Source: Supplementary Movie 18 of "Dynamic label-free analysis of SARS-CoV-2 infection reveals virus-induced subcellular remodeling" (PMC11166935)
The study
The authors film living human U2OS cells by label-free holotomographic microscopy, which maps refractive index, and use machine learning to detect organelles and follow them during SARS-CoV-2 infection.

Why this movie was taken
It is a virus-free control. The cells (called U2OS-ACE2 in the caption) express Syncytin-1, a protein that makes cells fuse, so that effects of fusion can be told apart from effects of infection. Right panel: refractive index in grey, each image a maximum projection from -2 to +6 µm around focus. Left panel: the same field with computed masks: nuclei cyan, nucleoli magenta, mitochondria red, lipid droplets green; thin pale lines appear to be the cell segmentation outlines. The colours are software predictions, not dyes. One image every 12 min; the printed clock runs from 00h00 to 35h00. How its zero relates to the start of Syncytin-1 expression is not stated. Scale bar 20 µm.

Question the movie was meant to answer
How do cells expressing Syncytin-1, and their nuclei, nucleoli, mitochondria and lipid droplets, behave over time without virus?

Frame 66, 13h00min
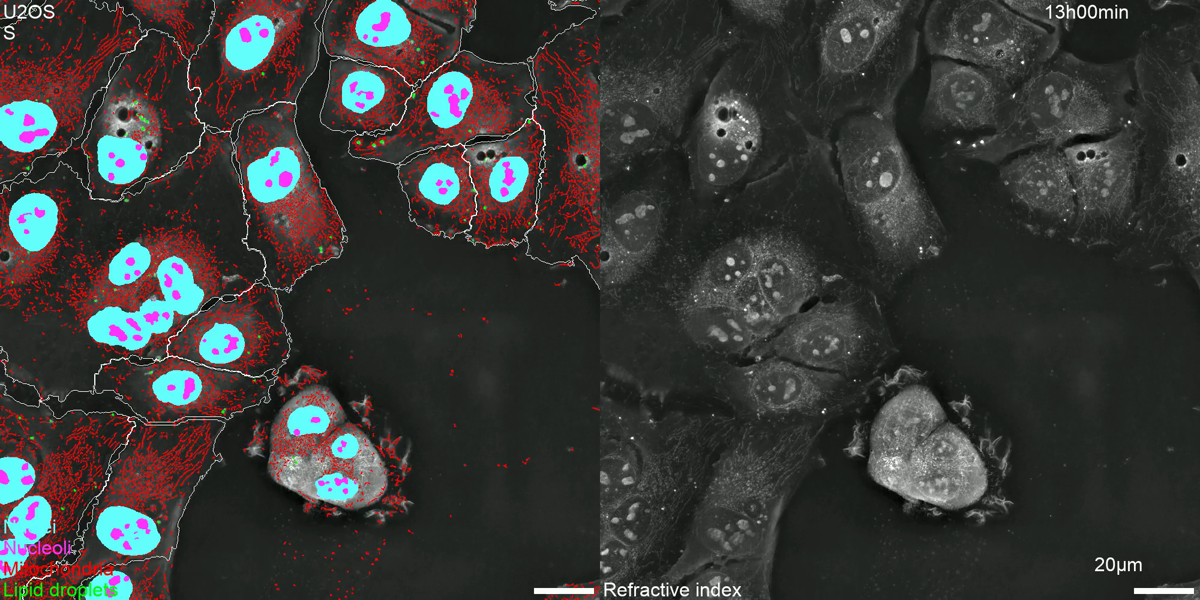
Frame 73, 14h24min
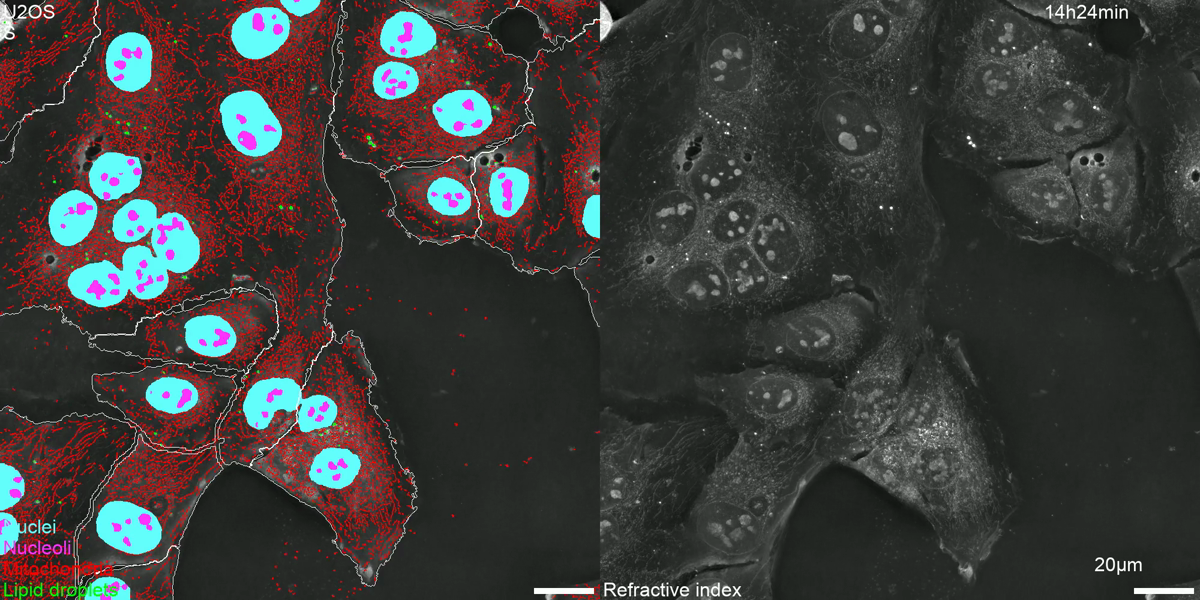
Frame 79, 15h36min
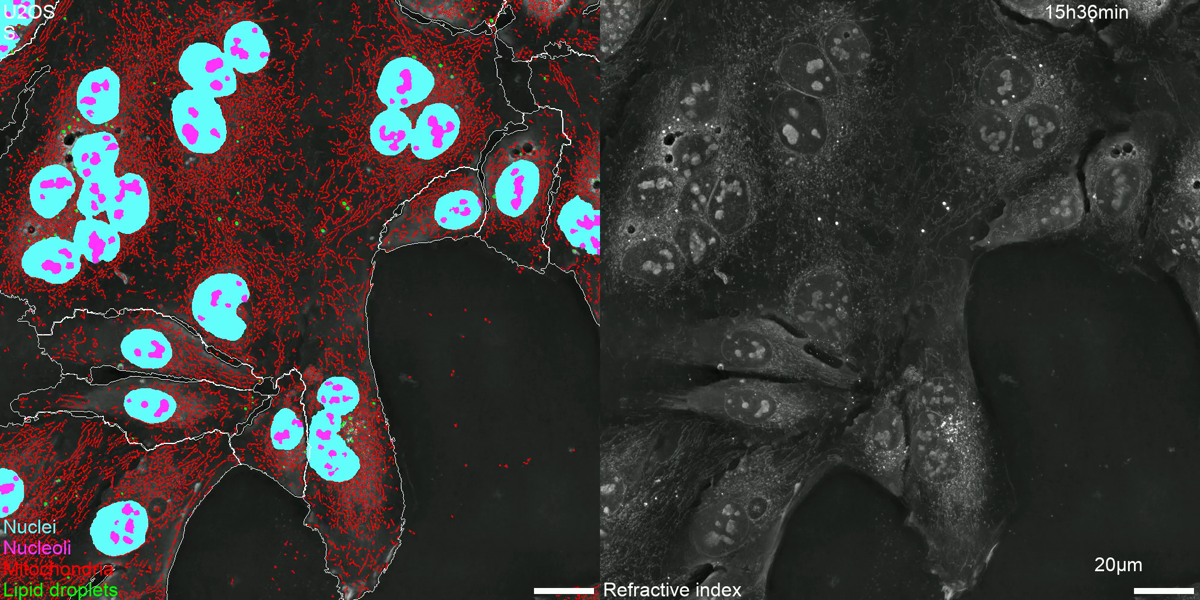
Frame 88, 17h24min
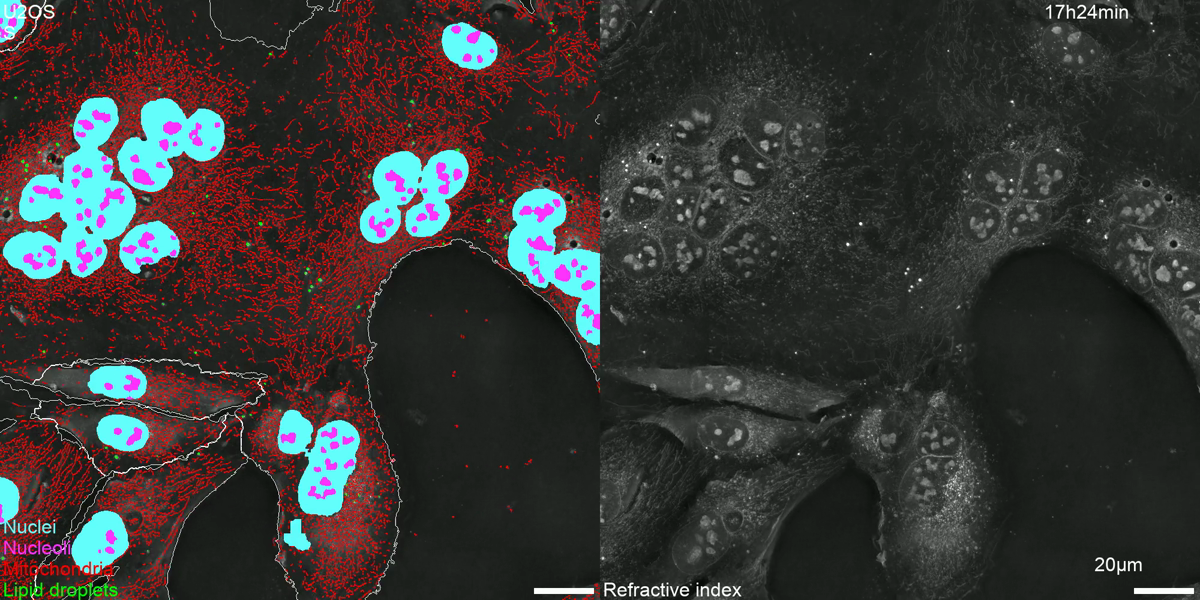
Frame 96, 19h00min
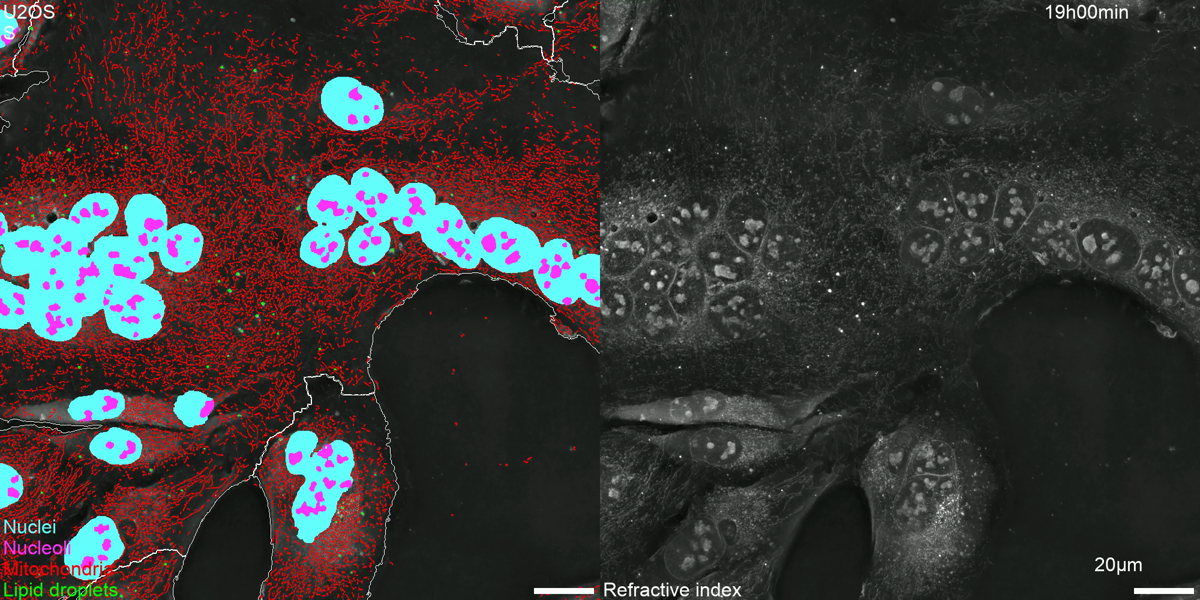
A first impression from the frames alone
The large syncytium shows no mitosis for 22 clock hours while unfused neighbours still round or divide. Seen: every trackable syncytial nucleus keeps nucleoli from 13h00 to 35h00. A lower-left neighbour rounds and splits at 22h36-23h12, and one of the two small daughters rounds at 35h00. Before fusion, divisions were frequent, and the small fused cell apparently did divide. Inference: cell-cycle exit may depend on how many nuclei share the cytoplasm, or on size, rather than on fusion itself. Virus-free arrest would matter when cell-cycle effects are attributed to infection.

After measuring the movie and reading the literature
Large fused cells not seen dividing; some neighbours divide
In three films of human U2OS cells made to fuse without virus, none of the three large fused cells was seen to divide in the frames checked, while some single cells beside them did; this fits published work linking this fusion protein to cell-cycle exit, but the films cannot show the cause.

What cannot be tested here comes first. The films carry no marker of DNA synthesis, p21, senescence or Syncytin-1 level, and end after about one cell cycle, so cause and permanence are open.

What is seen: in three virus-free Syncytin-1 films, 0 of 3 large syncytia (about 25, 12 and 15 nuclei) showed a mitosis in the frames checked. Movie 18 was checked closely, at every second frame or better apart from a few upper nuclei; Movies 17 and 19 more coarsely. In the same three fields at least four unfused cells divided beside or near the syncytia. In Movie 18 one of two sister cells born at 12h12 rounded again at 34h48-35h00, a cycle of at least 22.6 clock hours. An unfused control still shows mitoses near 34h30.

How strong is the contrast? Before fusion I count about ten divisions in about 247 nucleus-hours in Movie 18. At that rate about twelve would be expected in the syncytium. But the other cells in that field also fell short after frame 66, with one or two events where about five would be expected, so some slowing may be general. At their lower rate only four or five would be expected in the syncytium, and nuclei that share a cytoplasm are not independent.

Two corrections to the finding: all three films break between frames 65 and 66, so hours across that point are not true hours and divisions there are lost. And many nuclei joined only at 15-20 h, so the assembled syncytium is watched for about 15 h, not 22.

The interpretation holds in part. Arrest after fusion is the best reading, at about 60%; long delay is the main rival. The idea that arrest depends on nuclear number is weak. One binucleate cell apparently divided soon after fusing, across the gap, and may already have been committed. Its 2-3-nucleus product and a 4-5-nucleus cell in Movie 17 did not divide.

The source passages and Fig. 3 that I read do not report this; Figs. 1, 4 and 6 were not opened as images. The biology is known: the nearest paper opened, PMC6745498, states that ERVWE1 fusion triggers senescence, and Spike syncytia without virus are p21 and SA-beta-gal positive (PMC11326701). The film adds a live illustration in U2OS cells and a caution when cell-cycle effects are credited to infection.

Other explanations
(a) Delay or censoring: the syncytium would divide later. About 25%. For: assembled cell watched about 15 h against a cycle of at least 22.6 h (one sister); several nuclei born at 8-12 h were not due until about 30-35 h. Against: mixed ages, and 0 of 3 syncytia.
(b) Field-wide slowing by density, stress or drug, not fusion. About 10%. For: lower rate among non-syncytial cells after frame 66 in Movie 18. Against: some neighbours do divide, and the control divides late.
(c) Syncytin-1 or doxycycline level rather than fusion: unfused cells may express less. About 10-15%; untestable here.
(d) Dependence on nuclear number or size (the first reader's idea). About 10%, overlapping with the main reading. For: one binucleate apparently divided. Against: it did so soon after fusing (about 1.2 clock hours plus the gap), so it may already have been committed; its 2-3-nucleus product and a 4-5-nucleus cell in Movie 17 did not divide.
(e) Mitosis missed in the gap, between samples or in blurred nuclei: about 5% for Movie 18 after frame 66, higher for Movies 17 and 19.

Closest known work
Nearest opened: PMC6745498 (passages). Same: states that ERVWE1 (Syncytin-1) fusion triggers senescence in several culture systems; placenta shows p16, p21, p53 and lack of proliferation. Differs: placenta and trophoblasts, no live division record in the passages read.
PMC11326701 (passages): Spike-induced A549 syncytia without virus are SA-beta-gal and p21 positive. Differs: other fusogen, stained markers.
Not opened: Chuprin et al. 2013, Genes Dev, 'Cell fusion induced by ERVWE1 or measles virus causes cellular senescence', PMC3828521 as listed in a check. I tried a wrong id. Whether it filmed mitosis or scored nuclear number is unchecked. PMC2669054: abstract listing only.
Left as new: only a live, label-free view in U2OS of 3 syncytia without visible mitosis beside dividing cells.

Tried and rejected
Bright-object detection as a mitosis counter: also catches dead debris (the ball from frame 161 in Movie 18), so events were judged by eye. Cyan mask area as nuclear count: falls late from mask failure and overlap. Clock time as true time: rejected across frame 66. Bright bodies over the Movie 19 syncytium from about frame 112 were read as separate cells moving in from the edge, some perhaps dying, and not counted as divisions.

